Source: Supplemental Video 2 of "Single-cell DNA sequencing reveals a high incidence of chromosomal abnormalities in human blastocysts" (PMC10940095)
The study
The authors thaw surplus human IVF embryos, frozen at the morula stage and donated for research, and culture them towards the blastocyst stage. They then separate the trophectoderm from the inner cell mass, dissociate both and sequence the DNA of single cells to count chromosomes.

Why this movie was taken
Embryos were filmed in an EmbryoScope time-lapse incubator to follow development, score morphology and measure surface area before biopsy. Videos 1-3 accompany three example embryos whose single-cell results are shown in a figure; from the order listed, this is probably embryo 4, but the file does not say so. It is a single transmitted-light view of one unstained embryo in one culture well (label "Well 4"), with no fluorescent marker and no experimental treatment beyond freezing, thawing and culture. Images were taken every 10 min; the printed clock runs from 15.6 h to 32.6 h (its zero point is not stated). There is no scale bar. No structures are labelled in the frames.

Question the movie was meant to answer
How do the shape, size and visible organisation of this thawed embryo change over time in culture?

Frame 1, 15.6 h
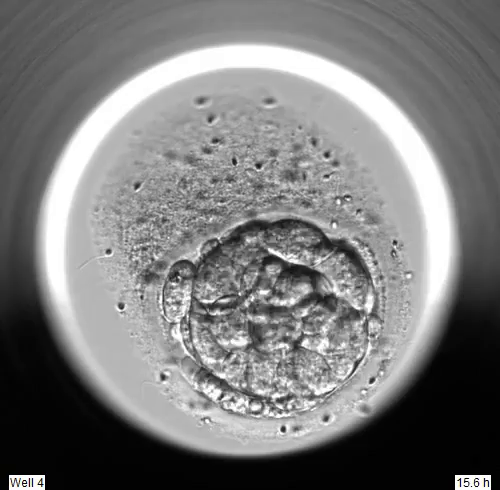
This is a human preimplantation embryo, thawed at the morula stage and now becoming a blastocyst. In mammalian embryos, outer cells polarise, seal their junctions and become trophectoderm. They pump sodium inward, water follows, and fluid opens a blastocoel, while enclosed cells form the inner cell mass. The zona pellucida surrounds the embryo until hatching. Single-cell sequencing will later ask which chromosomes each lineage carries; this movie can show only form, size and timing, not chromosome content.

At 15.6 h the embryo is a tightly packed, compacted mass. Its outer cells still bulge in a scalloped outline, and many borders remain visible, so the wall has not yet been stretched into a thin epithelium. Curved, sharply edged gaps beneath the upper cells may be the first fluid pockets, but one focal plane cannot separate these from folds between overlapping cells. There is no single large cavity and no distinct inner cell mass.

A rounded cell or large fragment at one side, and a granular crescent beneath, lie outside the main mass; they were probably excluded at compaction or damaged by freezing. Sperm from insemination remain caught in the grainy coat around the embryo, probably zona, strikingly thicker on one side.

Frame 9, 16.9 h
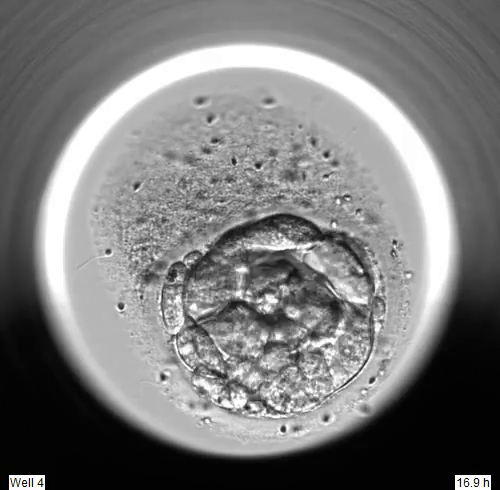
The embryo is starting to cavitate: fluid is probably collecting between its outer and inner cells. The gap beneath the upper cells widened steadily, most clearly after about 16.4 h, and now forms a smoother space under an arched roof. This persistent, one-way opening favours a fluid pocket over a fold between cells, though a single focal plane cannot show how far it extends.

The roof cells are flattening from bulging domes into a longer, smoother arc, as expected when sealed trophectoderm is stretched by pressure from inside. Below them, cells remain crowded and deeply overlapped; some may become inner cell mass, but their fate cannot be read here.

The whole embryo enlarges only slightly, so much of the change is internal rearrangement plus filling of spare space inside the zona. It presses the excluded cell at its side into a thinner strip and crowds the granular crescent, whose border with the embryo becomes harder to follow.

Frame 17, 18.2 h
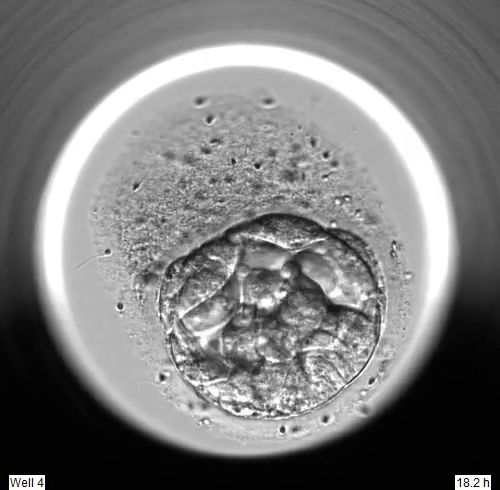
The embryo is now inflating as well as rearranging, with fluid probably accumulating in several places at once. The space under the roof has deepened, and clear gaps have opened along both flanks. Thin strands span some gaps, probably cell contacts or processes stretched as neighbours are pushed apart. In mouse embryos, many small lumens drain into one blastocoel; whether these spaces connect is not resolvable here.

The main mass spreads sideways, most noticeably between about 17.4 and 17.6 h, taking over the room held by the excluded cells. They are squeezed thin or displaced, and no longer stand out as separate rounded bodies. The outer boundary barely moves, so the embryo is mainly filling spare space within the zona.

The roof cells are still thick and lens-shaped, so the flattening I described earlier remains limited. Small spheres now persist within the interior, perhaps blebs, fragments or vesicles. The crowded cells below still form no distinct inner cell mass.

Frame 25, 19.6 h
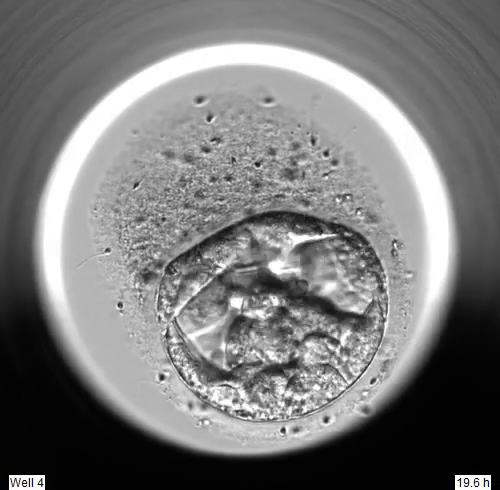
The embryo is probably gathering its separate fluid spaces into a larger blastocoel. From about 18.9 h, the dark partition between the space under the roof and the one on the far flank fades, and by 19.6 h a broad clearer region spans much of the upper embryo. Pockets merging would explain this, as in mouse (PMC6912163), but so would a dividing cell stretching thin or leaving the focal plane.

The outer cells now look more like an epithelium under tension: the thick lens-shaped roof cell thins, and the notch beside it smooths into one continuous arc. The opposite flank's gap also widens into a triangular space, still crossed by a strand, so some contacts persist.

The embryo also enlarges as a whole for the first time: it becomes about 4% wider and its outlined area grows by 7-8%, partly by filling the notch beside the roof. Sperm around it spread apart by a little under 1%, so rising pressure is probably beginning to stretch the zona. The crowded cells now lie beneath a more continuous upper edge, and the small spheres become harder to distinguish. This mass may contain future inner cell mass, but overlying trophectoderm could contribute to it.

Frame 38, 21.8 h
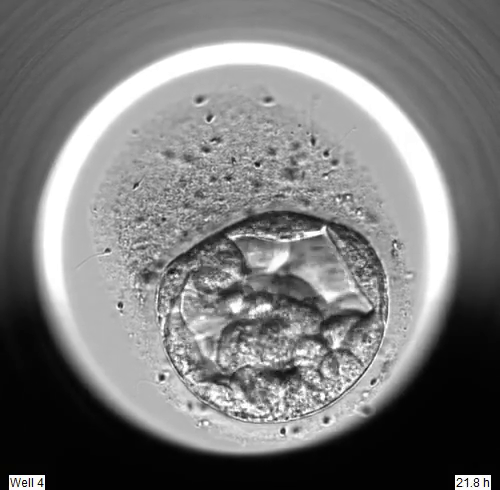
The embryo is consolidating its blastocoel while the cells around it continue to change shape. By 19.9 h the upper fluid space is a clear chamber with taut, angular walls, and it persists to 21.8 h, which strengthens the case for a real cavity. Its corners lie where neighbouring outer cells meet, probably at junctions that hold while fluid pushes the cell faces apart.

The roof cell is lens-shaped again by 19.9 h, so the thinning I described was not lasting; division or a change of focal plane could explain it.

From 20.9 h, one outer cell, or an overlapping pair, shortens from a long wedge along the near flank and bulges into the cavity. This could be rounding before division or local contraction, but no chromosomes or daughter cells are visible. The adjoining flank space narrows, so filling is not uniform.

Toward the far flank, crowded cells become more distinctly lobed as a small gap opens between them. The central cluster looks rounder, but its identity remains uncertain. After the growth up to 19.6 h, the outer boundary hardly changes, so this is mainly internal remodelling.

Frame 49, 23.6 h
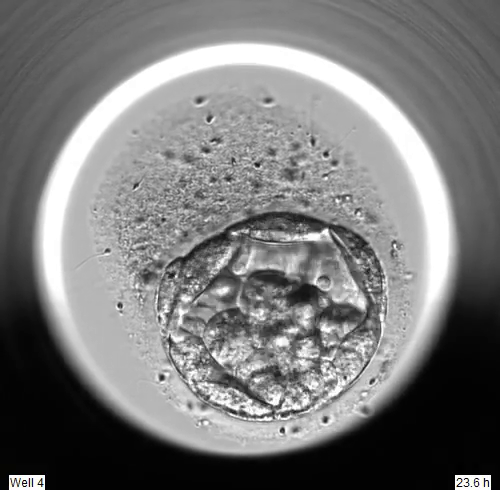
The embryo stops growing and begins to contract slightly, while its outer cells form a more continuous wall around the blastocoel. Its outlined area holds until about 22.8 h, then falls by roughly 4% by 23.6 h. The excluded cell bulges out again as a strip beside the near flank, and a thin gap opens between the wall and the zona on the far flank, so the wall has eased inward. A small loss of fluid or a contraction of the wall could explain this.

The bulging near-flank cell, or pair, stays rounded until about 22.4 h, with a border setting a smaller wedge apart from its rounded part at 22.1-22.3 h, and is spread along the wall again by about 22.8 h. Division followed by re-spreading would fit, as would a passing contraction of overlapping cells; no clear cleavage is visible.

As this bulge retreats, the flank space reopens and appears to join the upper chamber, though they could still be separate at another depth. Angular corners persist where wall cells meet, so junctions seem to hold. A cleft also lengthens between the lower wall and the lobed cluster, making the cluster a better candidate for inner cell mass, although overlying trophectoderm could contribute. Small spheres appear at the cavity's edges, one by 22.4 h and another by 23.3 h, probably blebs, vesicles or fragments.

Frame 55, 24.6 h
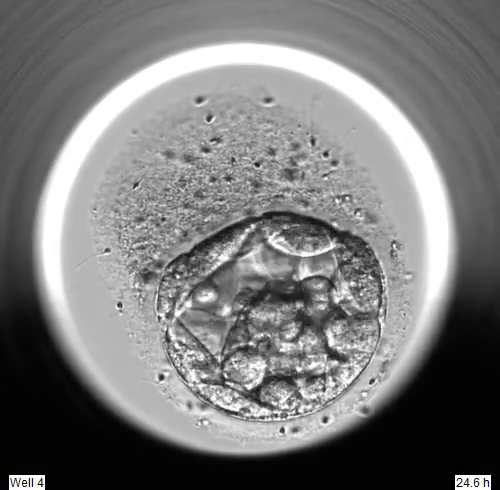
The embryo keeps its blastocoel while redistributing it: the cavity narrows beside the thickening roof and one flank, and opens along the other. The roof cell bulges inward from a shallow lens into a dome by about 24.1 h, and its flank neighbour broadens from a thin wedge by 24.6 h. Opposite them, fluid space deepens to a sharp wall junction as the cluster draws back. With little change in overall size, local contraction and fluid displacement could explain this.

The cluster also pushes out a smooth lobe at 23.8 h, where the small sphere lay, which then settles into a persistent dome. A growing bleb or a moving cell would fit.

Near the lower wall, a distinctly rounded cell appears at 24.1 h and remains; it could be entering division, though no cleavage is visible. The cleft I used to favour inner cell mass was lost and only partly reforms, so that support weakens. Several cells change together around 24.0-24.1 h, so rotation or refocusing may contribute.

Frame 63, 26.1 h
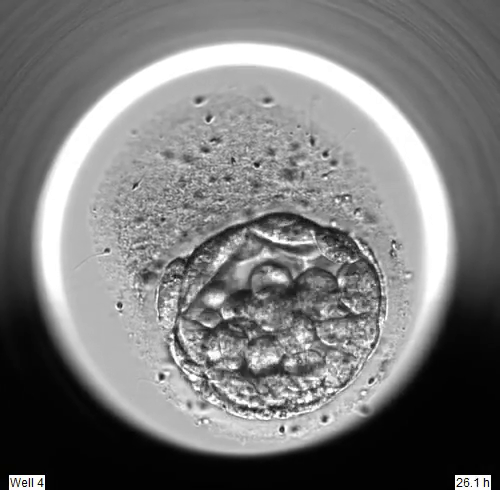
The embryo is contracting, probably losing some blastocoel fluid while its wall recoils. The far flank goes first: its thickening wall fills the space there by 25.0 h and draws away from the zona at the upper shoulder. The space on the near flank, beside the excluded cell, then closes by about 25.5 h, and the upper chamber becomes shallower but persists. By 26.1 h the wall has also left the zona along the near flank and below. The excluded cell stands out beside it, with granular material in the lower gap, so neither was lost when the embryo spread earlier. By 26.3 h the embryo's own outline covers about 14% less area than at 23.0 h, perhaps a fifth less volume. This is well short of the 50% loss that one clinical time-lapse study calls collapse (PMC6993169).

The roof cell, rounded at 24.1-24.6 h, lengthens toward the far flank, and by 25.8 h a sharp border splits it into a thinner roof cell and a lens-shaped shoulder cell. It has probably divided, although a neighbour sliding into view could look similar.

As stretch eases, other cells round up: the far-flank wall resolves into several bulging cells, and smooth domes rise from the cluster by 26.0 h. These need not be new cells. In mouse blastocysts, fluid can escape when junctions weaken around dividing trophectoderm; a brief leak or actomyosin contraction could act here. Refocusing may sharpen borders, but would not readily explain the retreat from the zona. Inner cell mass remains unidentified.

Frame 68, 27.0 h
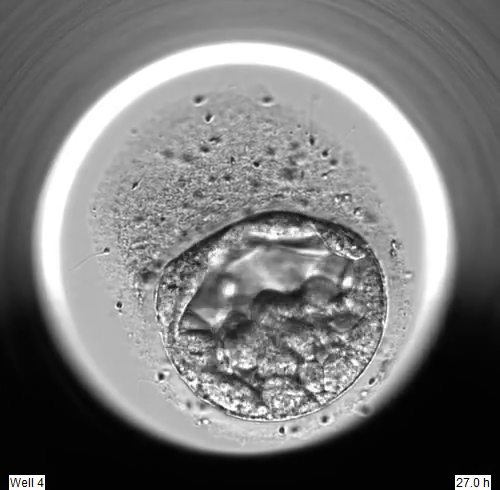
The embryo is recovering from its partial collapse: the blastocoel refills and the wall presses outward again within an hour. Cavity growth leads, as the central dome flattens and sinks from about 26.5 h and the upper chamber widens toward the flank beside the excluded cell. The gap between outer cells and zona narrows more gradually, and by 27.0 h it has largely closed there and below. The excluded cell is crowded into the shoulder of the embryo, and the notch beside it smooths out.

Such quick recovery suggests that the trophectoderm resealed, or leaked only briefly, and that sodium pumping again draws water inward; relaxation of a contracted wall could also contribute. Wall cells lose their rounded profiles as the embryo spreads, supporting my earlier reading that the bulges came partly from lost stretch, although focus also seems to have shifted.

A small sphere persists in the cavity. The remaining cells form a broad, lobed mass, still without a distinct inner cell mass.

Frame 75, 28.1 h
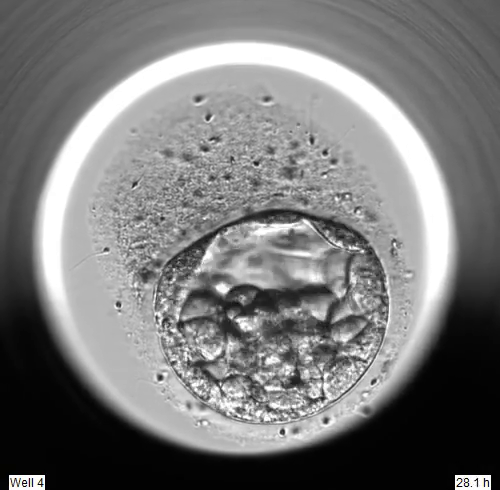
The embryo is refilling its blastocoel under enough pressure to stretch the roof again. After a slight dip at 27.5 h, when the wall briefly stood off the zona along the excluded cell's flank and below, it spreads back and ends about 5% larger in outlined area than at 27.0 h. A small leak or contraction would fit the dip, which has almost gone by 27.6 h.

From 27.5 h the roof thins and the cavity extends up beneath it. The neighbouring shoulder cell, probably a daughter of the earlier roof cell, flattens from a deep bulge into a thinner lens, as expected if rising tension stretches it along the wall.

The cavity's floor behaves differently: cells there round into smooth, sharply bordered domes, and the wedge of fluid on the excluded cell's flank is lost. By 28.0 h clear angular spaces lie among the cells on both flanks, perhaps new fluid pockets or thin cells seen in profile. Sharper borders partly reflect focus. The cluster is now clearly confined below the cavity, but still cannot be identified as inner cell mass.

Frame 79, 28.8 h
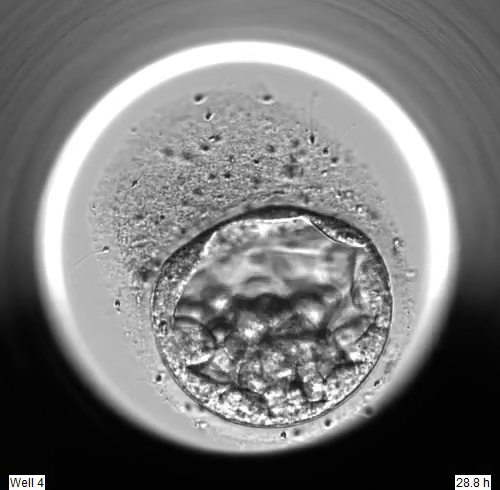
The embryo is now expanding as a whole, because its blastocoel is gaining fluid faster than spare space inside the zona can absorb it. Its outline widens by about 3% in both directions over some 40 min, and sperm caught around it shift slightly outward, so the zona itself is probably being stretched. Earlier filling was mostly internal.

The cavity deepens toward its floor and extends down the flank opposite the shoulder cell, reopening the wedge that had closed. There the wall draws out into a smooth, thinner sheet by 28.5 h, and the dome beneath it flattens. Sustained sodium pumping with well-sealed junctions would explain this; the trophectoderm seems to be holding pressure after its contraction.

The cells of the central floor stay domed and crowded, sinking only slightly, perhaps because cell adhesion holds them together. Angular spaces on both flanks persist, favouring real gaps or stretched cells over a passing focus effect. The cluster still cannot be called inner cell mass.

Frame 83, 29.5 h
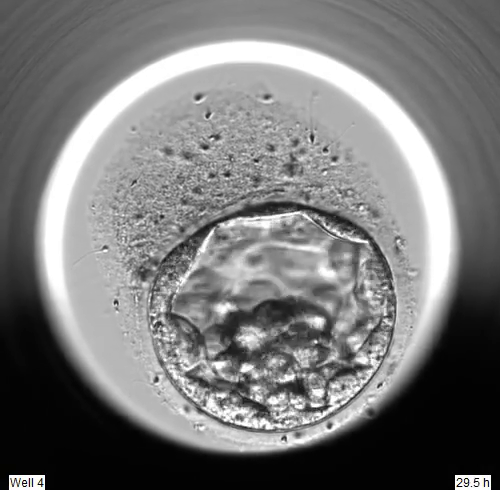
The embryo is now a steadily expanding blastocyst whose crowded floor is gathering into a central mound. Its outline grows by another 3-4% in each direction over about 40 min, without a dip, and nearby sperm again shift slightly outward. If depth grows similarly, volume rises by roughly 10%. Sustained expansion suggests that trophectoderm junctions are holding while ion pumping draws water inward and the zona yields.

The cavity extends down both sides of the central cells. Their broad shelf narrows, especially from 29.1 to 29.3 h, into a compact dome, while the fluid space below the shoulder cell opens further down that flank. Wall cells are probably being pulled outward while adhesion keeps the central cells together. This makes the mound the best inner cell mass candidate so far, strengthening a case I had weakened, although overlying trophectoderm could still contribute.

The wall stretches unevenly: the roof thins slightly, but a cell on the flank opposite the shoulder cell remains a thick dome.

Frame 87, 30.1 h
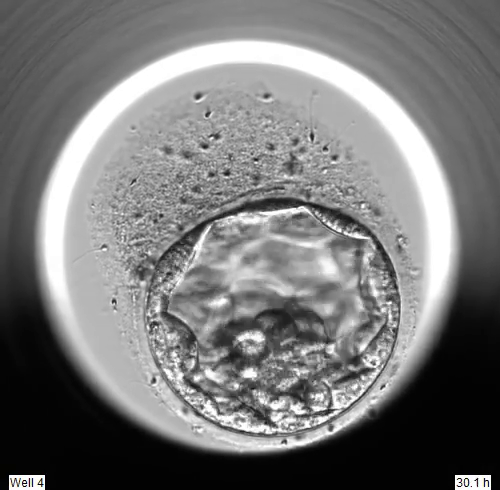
The embryo keeps inflating at about the same pace, and its zona continues to yield. Its outline grows by another 3% or so in each direction, without a dip, and sperm on opposite sides move slightly apart, so the trophectoderm still seems to be sealed and drawing in fluid.

The blastocoel takes much of the gain: its roof rises with the wall while its floor sinks, deepening it by perhaps 15%. Pale arcs crossing the cavity are probably borders of flattened wall cells lying above or below the focal plane. The wall still stretches unevenly, as the thick flank dome opposite the shoulder cell persists.

From about 29.8 h the top of the mound resolves into separate smooth domes, probably individual cells bulging into the cavity. It is therefore less uniformly compact than I described, though focus may contribute. The mound remains the best inner cell mass candidate, but wall cells lying over it could produce the same domes.

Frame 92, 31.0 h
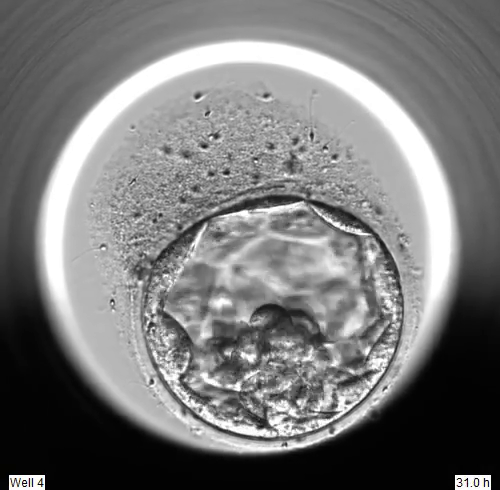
The embryo is still inflating, but more slowly: its outline grows by nearly 3% in each direction over some 50 min, about two-thirds of the recent rate. No dip interrupts this, so the trophectoderm still seems sealed. A stiffening zona resisting further stretch, or a slight fall in net fluid transport, could explain the slowing.

The mound's cells are rearranging while the blastocoel grows. Three smooth domes line its top by 30.5 h; afterwards the one nearest the thick flank cell sinks and loses its sharp edge, while the central dome stays prominent and ends slightly higher in the cavity. The mass below looks narrower and more granular, suggesting cells gathering under the central domes, though a shift in focus could contribute. This modestly supports inner cell mass, but overlying trophectoderm remains possible.

The thick flank cell stays domed, with a clearer notch beneath it, so wall stretch remains uneven. Its neighbour toward the roof remains thin and taut.

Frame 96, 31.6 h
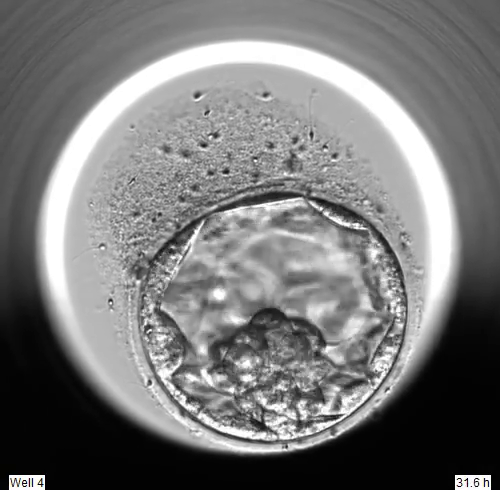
The embryo's expansion picks up again slightly, and the central mound now stands out as a cohesive cell cluster, its strongest case yet for being inner cell mass. The outline grows by about 2.5% in each direction in some 40 min without a dip, and flanking sperm shift slightly outward. The slowing I described was therefore largely temporary, which argues against the zona having reached a stiff limit; sealed trophectoderm is probably still pumping sodium and drawing in water.

The mound's top barely moves, but from about 31.3 h its domes join under a more continuous, lobed border. By 31.6 h rounded cells define its shoulder toward the thick flank cell, and clearer space separates them. Adhesion probably holds this group together while the wall is pulled away, although sharper focus contributes and overlying trophectoderm remains possible.

Thin oblique sheets still link the mound's other side to the wall, perhaps stretched wall cells or persistent contacts. The thick flank cell remains domed.

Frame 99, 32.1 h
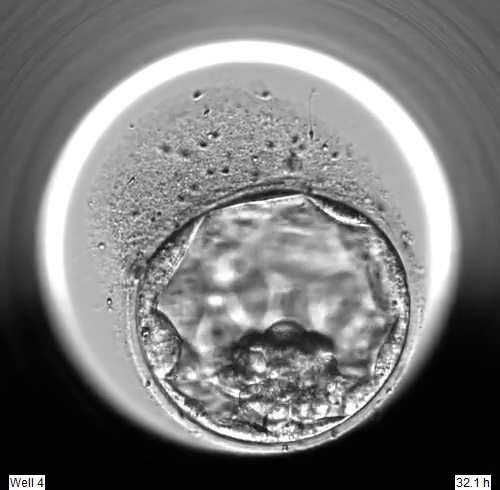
The embryo is still inflating, and its blastocoel now deepens at the expense of the central mound, which settles toward the lower wall. The outline grows by roughly 2% in each direction over half an hour without a dip, so the trophectoderm is probably still sealed and drawing in water.

The mound sinks step by step while its rounded shoulder beside the thick flank cell recedes, leaving a narrower, flatter-topped cluster capped by one smooth dome. Fluid pressure, together with outward stretching of the wall beneath it, could press an adherent inner cell mass into this lower shape; rotation or refocusing could contribute.

On the mound's other side, below the roof's shoulder cell, the oblique sheets linking mound and wall fade by 32.0 h, and clear space reaches further down that flank. Contacts may have released or stretched thin, but could also have left the focal plane. This greater separation favours inner cell mass, without excluding overlying trophectoderm. The thick flank cell remains domed, so stretch is still uneven.

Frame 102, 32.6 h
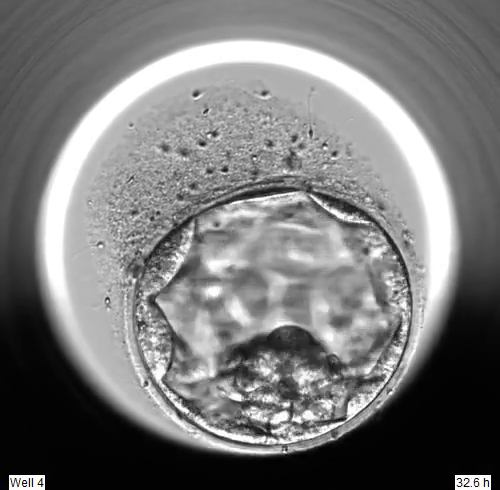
The embryo is still inflating as filming ends, while its wall redistributes the stretch between cells rather than evening it out. The outline grows by nearly 2% in each direction in half an hour without a dip, consistent with a sealed, pumping trophectoderm. The thick flank cell becomes slightly shallower and longer, continuing a gradual change, but is still a dome at 32.6 h. Between 32.3 and 32.6 h its junction with the neighbour toward the roof moves along the wall toward the roof and sharpens into a notch. That neighbour, until now thin and taut, rounds into the cavity. Tension may be shifting between the two cells, or the neighbour may be rounding for another reason such as division, though a focus change could contribute.

The mound sinks a little further and changes from flat-topped to a sloping, dome-capped cone by 32.5 h. Its shoulders recede on both sides, as expected if the wall drags its base outward while adhesion holds the middle together. A sharp wall edge also emerges beside its base on the shoulder cell's side.

The embryo ends as an expanded blastocyst inside an intact-looking zona, with a probable inner cell mass. Only isolating and sequencing its cells can address chromosome content.

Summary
This thawed human embryo becomes a blastocyst, probably because trophectoderm pumps sodium inward and water follows across an increasingly sealed wall. At 15.6 h it is a compacted, scalloped mass. From about 16.4 h gaps open between outer and inner cells, and by 19.9 h a taut-walled blastocoel persists. Projected area, including the material inside the zona, rises by about 13% by 19.6 h and then levels off. From about 23.0 h the wall eases inward, and between 25.0 and 26.3 h a stronger contraction shrinks the cavity and draws the wall off the zona; the embryo's own outline loses about 14% of its area. Refilling is well under way by 27.0 h, with a slight dip at 27.5 h. Sustained expansion follows: between 27.0 and 32.6 h the diameter grows by roughly 20-25%, wall cells stretch and the zona thins, while centrally crowded cells gather into a mound, probably inner cell mass. During the contraction the rounded roof cell probably divides, leaving a roof cell and a lens-shaped shoulder cell in the wall.

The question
The movie answers this partly. It clearly shows the embryo passing from compacted mass (15.6 h) through early blastocoel (19.9-21.8 h), contraction (mild from 23.0 h, strongest at 25.0-26.3 h) and refilling (27.0 h) to expanded blastocyst (30.1 and 32.6 h). Projected area rises by about half from 27.0 to 32.6 h; without a scale bar I cannot give absolute size. Internal organisation is less certain. The mound is a good inner cell mass candidate by 31.6-32.6 h, but one focal plane without lineage markers cannot exclude overlying trophectoderm. Cell number, fate and chromosome content are not shown, and one embryo cannot show what is typical.

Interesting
1. The blastocyst contracts and refills before sustained expansion. The loss, perhaps a fifth of its volume, is well below the 50% that one clinical time-lapse study calls collapse (PMC6993169). Two cells round up at about 24.1 h, before the stronger phase, and one probably divides during it, so a brief leak around dividing trophectoderm is possible; the milder phase began earlier, and wall contraction would also fit. I am fairly sure of the contraction, but not its cause. Faster, multi-plane imaging with membrane and DNA labels and an extracellular fluorescent dextran could separate leakage from contraction.

2. A rounded cell or fragment and granular material lie outside the main mass at 15.6 h, are squeezed from view, and reappear when the wall draws back. They could be freezing damage or cells excluded at compaction; in other human embryos, excluded cells and debris are often chromosomally abnormal (PMC5575028, PMC7539487). Their presence is clear, but their nature and final fate are not. Viability staining, three-dimensional tracking and separate sequencing could test this.

3. Wall cells stretch unevenly: one flank cell stays a thick dome from about 29.5 h to the end, becoming only gradually shallower, and its thin neighbour rounds up at 32.5-32.6 h. They may differ in tension, adhesion or division state. The shape difference is fairly certain, its cause is not. Live membrane and chromatin imaging, followed by actomyosin and junction staining, could test this.

